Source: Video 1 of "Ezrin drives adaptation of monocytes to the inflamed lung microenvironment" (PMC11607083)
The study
The authors delete ezrin, a protein that links actin filaments to the plasma membrane, in mouse monocytes and macrophages, and compare these cells with wild-type ones during the response to lipopolysaccharide (LPS), a bacterial product, in the lung and in culture.

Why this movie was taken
It is the wild-type half of a live-imaging pair; Video 2 shows ezrin-knockout monocytes. The cells are primary Ly6C+ monocytes from mouse bone marrow, which the methods describe as cultured on type I collagen and given LPS from Pseudomonas aeruginosa (1 µg/mL). Single panel: brightfield (grey) shows cell morphology and yellow is an actin stain. The printed clock (h:min:s) runs from 0 to 2:40:46 over 18 frames, about 9.5 min apart if evenly spaced; the supplement instead states 30-minute intervals for 6 h and the methods hourly imaging, so the true timing is uncertain. Scale bar 9.9 µm.

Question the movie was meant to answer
What happens to the shape, actin signal and integrity of a wild-type monocyte over time in LPS?

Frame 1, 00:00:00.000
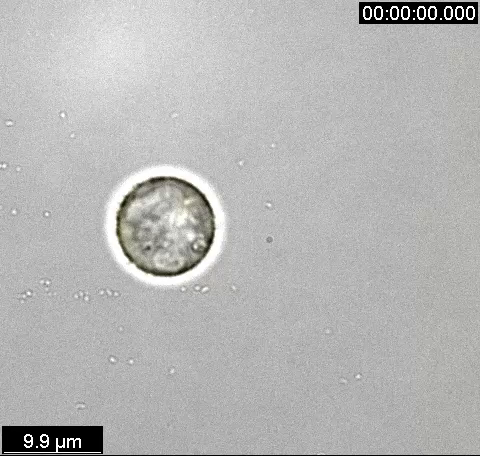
A Ly6C+ monocyte is a circulating inflammatory cell that must turn from a floating sphere into an adherent, crawling one when it enters infected tissue. Its shape is set by the actin cortex, a thin contractile mesh beneath the plasma membrane, which ezrin and its relatives tether to membrane proteins. From other work, LPS acts through TLR4 to switch on NF-κB and cytokine genes and to remodel actin, while integrins gripping collagen allow spreading. Strong LPS signalling can also, in some settings, end in lytic death. This wild-type cell has ezrin, so the movie sets the normal course of shape, actin and membrane integrity against which the knockout is judged.

At the start the monocyte is rounded and unspread: it is a nearly perfect sphere about 10 µm across, with no lamellipodium or trailing tail, and its bright halo fits a tall cell that has barely flattened onto the collagen. The smooth, unbroken outline suggests even cortical tension and an intact membrane. Granular cytoplasm fills it, with a small round body near one edge that is probably a vesicle or vacuole. The actin stain is faint, with slight traces at the rim and inside, so no concentrated actin structure can be identified yet.

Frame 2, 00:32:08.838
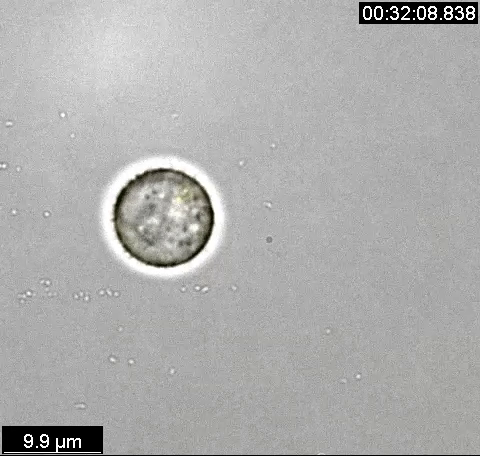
The monocyte stays rounded and intact about half an hour into the recording, so LPS has not yet driven visible spreading or lysis. Its diameter is still about 10 µm and its halo is undiminished, which fits a cortex under even tension and only a small area of contact with the collagen. The whole cell has shifted by just under 1 µm while particles on the substrate stayed put. With no protrusion or tail, this is more likely rolling or drifting on loose attachments than crawling.

Inside, the cytoplasm has been rearranged: distinct dark and bright granules now stand out, and the round body near the edge is no longer recognisable. Vesicle traffic or cell rotation could do this, as could a small focus change. The actin stain is slightly clearer in one small internal patch, too weak to call new assembly. Fine irregularities along the rim may be microvilli or short surface folds, which ERM proteins such as ezrin support in other cells.

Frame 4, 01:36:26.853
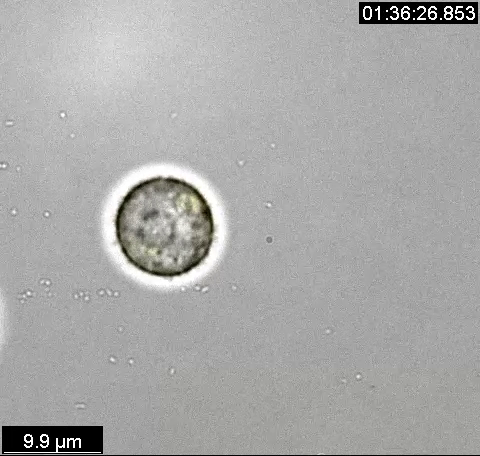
The monocyte holds its spherical, intact state past an hour and a half, so LPS has still produced no visible spreading, blebbing or lysis. Its diameter stays near 10 µm with a full halo, and swelling would be expected if its membrane had become leaky. Its rim keeps fine bristle-like irregularities, consistent with microvilli or folds.

The actin stain has strengthened modestly. The earlier internal patch became brighter near the cortex, then broader and more diffuse, and a second faint patch now lies across the cell. This may be local actin turnover around vesicles or at the cortex, though dye in endosomes could look similar.

A rounded area ringed by dark clumps, probably the nucleus, has become clearer on the side away from the first patch. The cell has moved about 0.9 µm back, to within roughly 0.1 µm of where it began. Its earlier shift was therefore a reversible wobble, which fits a loosely held cell better than directed crawling. The halo of what is probably a neighbouring cell has reached the field's edge, by crawling or drifting.

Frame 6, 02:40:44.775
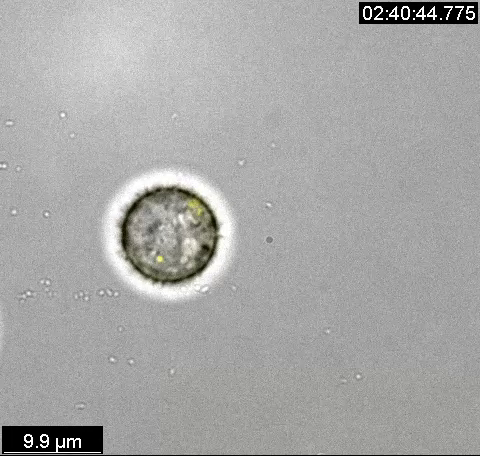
The monocyte is still intact and spherical at 2:40 on the clock, about 10 µm across. LPS has therefore caused no visible spreading, swelling or lysis, which fits a cortex still firmly coupled to its membrane. In other work, mouse macrophages given LPS plus interferon-γ contract for about two hours and then spread (PMC9180445); this monocyte shows neither. It has slid just under 1 µm, without a leading edge.

The main change is internal: much of the brightest actin stain has gathered into compact foci. The patch near the cortex first partly encircled a vesicle-like body, then became a brighter clump against the cortex. The second patch condensed into a single spot about half a micrometre wide, seen in two successive frames. Actin may be assembling around macropinosomes or endosomes, though probe trapped in endosomes remains possible. A weaker rise continues across the rest of the cell, so slow probe loading or a general gain in actin may accompany the foci; no bright cortical ring has formed.

Short spikes now fringe much of the rim, strengthening the case for microvilli or small filopodia. Particles on the substrate remain equally sharp, so a change of microscope focus is an unlikely cause. Pale compartments beside the presumed nucleus are probably vacuoles, suggesting continued membrane traffic.

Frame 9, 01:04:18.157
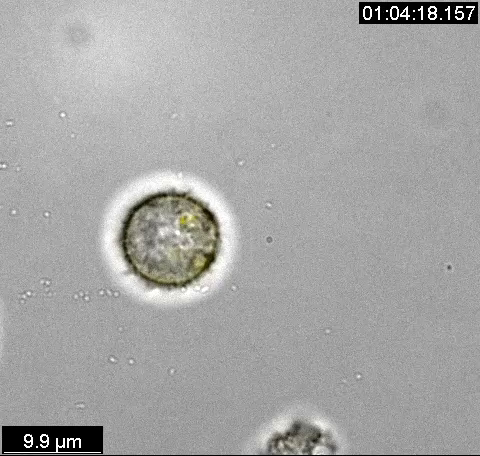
The monocyte is still an intact sphere about 10 µm across, so LPS has not yet driven spreading, swelling or lysis. The printed clock has restarted, but the same cell continues on the same substrate with recognisably similar contents. Summing the stamps gives nearly four hours, though the true elapsed time is uncertain.

Inside, the actin-stained clump has moved roughly 1 µm inward from the cortex, while the compact second spot vanished early, so it was transient. A new faint patch lies near the cortex, where a large pale vacuole appeared earlier in this interval. Inward traffic of actin-coated vesicles could explain this, though endocytosed probe fits equally well. Stain has also risen by about a third across the whole cell, and a thin, faint line of it now follows part of the rim, probably the first visible cortical staining.

The rim keeps its short spikes, and one thin projection now extends further, probably a small filopodium. A ragged, granular cell has arrived nearby. It may be damaged or strongly ruffled, but its lysis was not seen.

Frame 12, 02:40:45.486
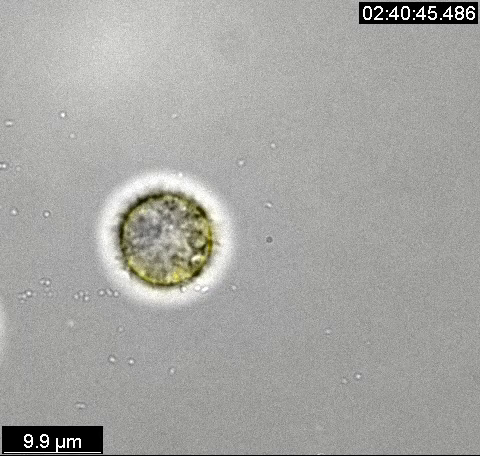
The monocyte is now building up actin stain at its cortex while staying rounded and intact, after about 5.3 h by the summed clocks. The clump that had moved inward returned to the cortex, then spread into a fainter band beneath it. The second patch condensed into a bright spot that then dispersed. Stain now lines about half the rim strongly, opposite the presumed nucleus, and the rest faintly.

The internal patches have not simply moved outward: rim signal rose by roughly three quarters while interior signal also rose, by about a quarter. The background outside the cell changed far less. Actin assembly or stabilisation beneath the membrane, with the dispersing patches adding a little, would explain the steeper rise at the rim; probe still entering the cell could contribute to both.

Vesicle-like bodies about 1 µm wide have appeared beneath that cortex; macropinocytosis is a plausible source, since LPS induces it in macrophages (PMC12702681), but uptake was not seen. Spikes persist without a lamellipodium. The diameter is unchanged, so there is no sign of swelling or lysis.

The ragged neighbour travelled roughly 14 µm in half an hour and left, by crawling or drifting, so its fate is unknown.

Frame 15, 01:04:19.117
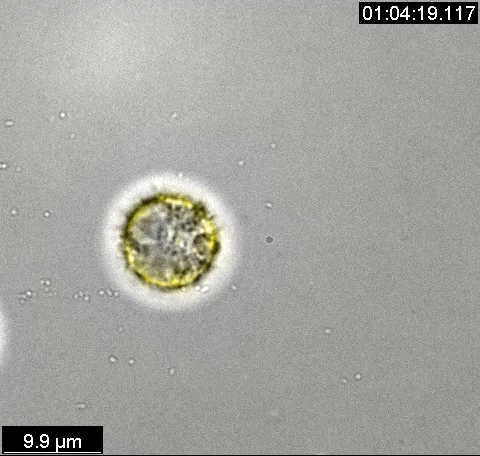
The monocyte is now concentrating actin at its cortex, where the stain lines nearly the whole rim instead of about half of it. The printed clock has restarted again; its stamps sum to about 6.4 h, though the true elapsed time is uncertain. The patch near the cortex first brightened, then spread into the band beside it, while separate arcs sharpened around the rim, including next to the nucleus. New filament assembly beneath the membrane, or inner filaments joining it, would explain this. The signal rose by more than half at the rim and about a third inside, with no further rise outside the cell, so background is a weak explanation, though gradual probe loading could contribute.

A rounded body over 1 µm wide, probably a vacuole, persists under the brightened cortex. Granules crowd the side away from the presumed nucleus, which suggests continued organelle sorting.

The monocyte has slid only about 0.5 µm and remains round and spiky, without lamellipodium, swelling or lysis. Its actin is remodelling without spreading. Ezrin may help hold that cortex to the membrane, but this cell alone cannot show it, and in another macrophage study removing ezrin, radixin and moesin together left membrane-cortex attachment unchanged (PMC11535515).

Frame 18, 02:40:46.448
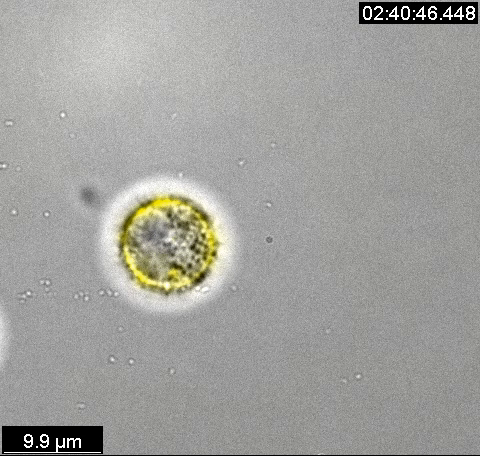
The monocyte reaches the last frame with its strongest cortical actin stain yet, still spherical and intact after about 8 h by the summed clocks. Its actin ring was patchy at first, then became more continuous, and thickened late into a broad arc on the presumed nuclear side. The ring remains uneven: it is also strong along part of the granule-rich side and weaker in other stretches, so granules do not simply mark where cortical actin is low.

Over this interval rim and interior signal rose together, each by about a third or slightly more, so the cortex gained stain without becoming more enriched relative to the rest of the cell. Filament assembly or stabilisation under the membrane could still drive this, especially if some interior signal comes from cortex above and below. A parallel rise also fits continued probe loading, now a stronger alternative.

Actin stain has also gathered again into a clump just inside the cortex, so the earlier spreading of such a patch was not a one-way loss of internal actin. The large vacuole is no longer distinct, and many small vesicles and granules fill that side; it may have shrunk or divided, or moved out of focus.

This wild-type cell keeps its shape, without spreading, swelling or lysis, as its cortical stain strengthens. Whether LPS causes this, or ezrin is required, needs unstimulated and knockout cells.

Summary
A monocyte's shape depends on a contractile actin cortex tethered to its membrane, in part by ezrin. This wild-type cell kept its shape while its actin stain rose about fivefold and came to line the cortex. The clock restarts twice, giving three runs of 2:40. These sum to about 8 h, against the supplement's 6 h, so the order of events is secure but their absolute timing is not.

In run 1, the cell began smooth and round with faint stain. Weak internal patches became compact foci by 2:40, when short spikes fringed the rim. In run 2, one clump lay about 1 µm further inside the cortex at 1:04, with a thin first line of stain along part of the rim. By 2:40, stain lined about half the rim strongly and vesicle-like bodies lay beneath it. In run 3, stain lined nearly the whole rim at 1:04. It was strongest at 2:40, with an inner clump and many granules on one side.

The rim gained faster than the interior from mid run 2 to 1:04 in run 3, which suggests filament assembly or stabilisation under the membrane. Afterwards both rose together, as continued probe loading would also produce. The cell wobbled back to its starting place early on, ended less than 2 µm from it, and never spread.

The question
Over time in LPS, this wild-type monocyte stays round and intact, while its actin signal rises and concentrates at the cortex. It remains 9.7 to 9.9 µm across, without swelling, blebbing or lysis, from the first frame to the last. The actin rise shows best by comparing run 1 at 1:36, run 2 at 2:40 and run 3 at 2:40.

The movie answers clearly for this cell's shape and visible integrity, and partly for actin, because probe loading is uncontrolled. Integrity is judged from outline alone, so a small leak could be missed. The knockout cell in Video 2 shows what failure looks like: early in its third run it widens from about 9.4 to 12.2 µm between two frames and loses most of its bright halo. The wild-type cell does neither. The knockout cell also has cortical stain from its first frame, which rises before it swells, so an actin ring needs neither ezrin nor a surviving cell. One cell per genotype, without an unstimulated control, cannot show that LPS caused the changes or that ezrin prevents lysis. In another study, macrophages lacking ezrin, radixin and moesin kept normal membrane-cortex attachment (PMC11535515).

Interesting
1. The cortex becomes uneven. In the last frame, actin stain is thickest in an arc on the presumed nuclear side, but it is also strong along part of the granule-rich side. This could be polarity established before spreading. I am confident of the late arc but unsure of its meaning. Confocal stacks with a nuclear dye, LifeAct and phospho-ERM staining would test it.

2. The rim changes from smooth to spiky during run 1 and stays so, without a lamellipodium. The spikes may be microvilli storing membrane. I am fairly sure they are real, because particles on the substrate stay equally sharp throughout, though the cell's own height could have changed. Scanning electron microscopy over time, with and without LPS or ezrin, would test this.

3. Actin-stained clumps form, move and disperse repeatedly, and vesicle-like bodies appear near the cortex. This could be actin turnover on macropinosomes or endosomes. Confidence is low, because trapped probe looks similar and the stain is not named: one common live probe, SiR-actin, can stabilise filaments and form bright aggregates within 6 h (PMC12684325). Fluorescent dextran uptake with a genetically encoded actin reporter, with or without a macropinocytosis inhibitor, would separate them.

